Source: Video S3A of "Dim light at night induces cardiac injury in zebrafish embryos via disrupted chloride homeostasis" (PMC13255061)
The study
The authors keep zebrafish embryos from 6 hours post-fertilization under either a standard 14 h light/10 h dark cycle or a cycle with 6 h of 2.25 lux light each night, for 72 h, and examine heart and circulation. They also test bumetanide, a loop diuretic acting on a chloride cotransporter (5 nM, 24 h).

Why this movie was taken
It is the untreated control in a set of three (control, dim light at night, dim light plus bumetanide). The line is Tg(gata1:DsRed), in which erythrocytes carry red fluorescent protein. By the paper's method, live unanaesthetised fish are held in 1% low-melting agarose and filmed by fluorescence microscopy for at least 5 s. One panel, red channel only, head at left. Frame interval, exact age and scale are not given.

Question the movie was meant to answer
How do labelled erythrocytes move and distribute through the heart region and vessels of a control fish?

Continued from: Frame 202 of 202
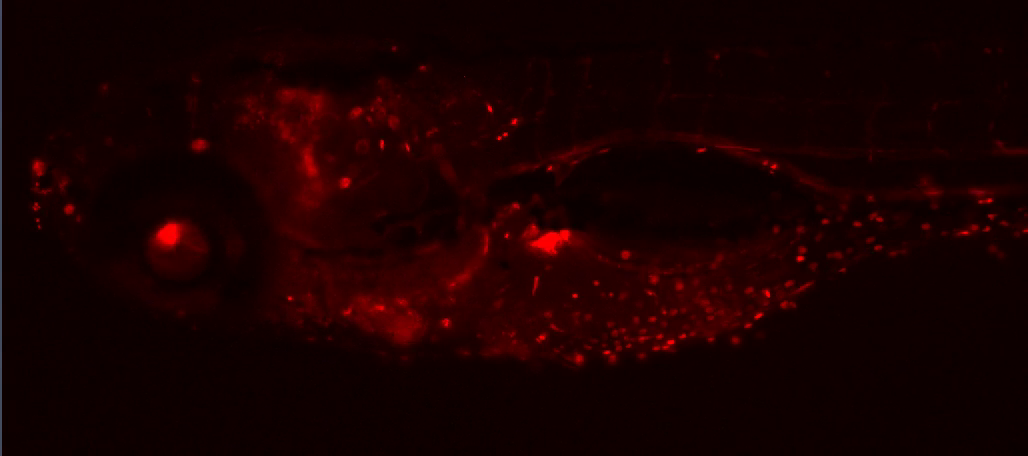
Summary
The larva's heart drives red cells through a closed loop, traced by DsRed; plasma and heart walls are unseen. Time is given by frame number because the interval is unknown. Throughout, cells coming down the common cardinal vein gather at the heart's inlet, and a broader, more ventral patch then fills, fitting atrium passing blood to ventricle. The ventral patch fills about every ten frames, nineteen times in all apart from any beats lost where one image repeats (frames 117–136). When it empties, fine hooped streaks appear in the ventral head, probably gill-arch arteries. Behind the swim bladder, cells move tailward in the upper axial vessel and headward in the lower one, identifying dorsal aorta and posterior cardinal vein. Aortic streaks are longer as the ventral patch empties (72–75) than when it is full (69–70), so ejection probably speeds flow.

Head veins beneath the ear supply the common cardinal vein intermittently, strongly at frame 30 and faintly by 137. Trunk cells climb some intersegmental vessels, creep along the dorsal vessel and descend others (26–116, 137–200). Filling and emptying still alternate at the end, without visible lasting pooling in the heart.

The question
The movie answers much of the question. In this control, erythrocytes circulate through heart, head, eye and trunk; they crowd the heart and large veins but pass singly or in short files through most intersegmental vessels. Heart signal alternates regularly between inlet and ventral patch, and trunk flow is visibly pulsed: a cell in the dorsal vessel advances mostly while the ventral patch is empty (142–162). Chamber boundaries, beats per minute, output and true speeds cannot be obtained, because frame interval and scale are missing. One control fish cannot show whether night light or bumetanide changes anything.

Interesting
1. Two dorsal trunk cells approach each other and descend one intersegmental vessel (frames 37–81), while just behind the head cells climb one vessel and descend its neighbour. In other zebrafish, about half the intersegmental vessels become arteries and half veins (PMC6737902), so pressure differences between them may set the direction in the dorsal vessel. The paths are clear, the cause inferred. Test: label arteries and veins, track cells at high speed, and occlude one vessel with a laser.

2. Signal through the lens rises and falls repeatedly; it fills the whole lens in one image (frames 76–78) and shrinks to a spot by 79. Cells may pass through hyaloid vessels intermittently, their images magnified by the lens. Confidence is moderate. Test: image a vessel reporter with the erythrocytes by light-sheet or confocal microscopy.

3. Most belly and snout spots, and the patch under the swim bladder, never move. The spots are probably skin cells, possibly ionocytes. A similarly placed, steady patch in another fish of the set makes gut or liver signal likelier than static blood, without proving it. Either could inflate area-based measures of pooling. Test: unlabelled siblings, an ionocyte marker, and a vessel reporter for the patch.

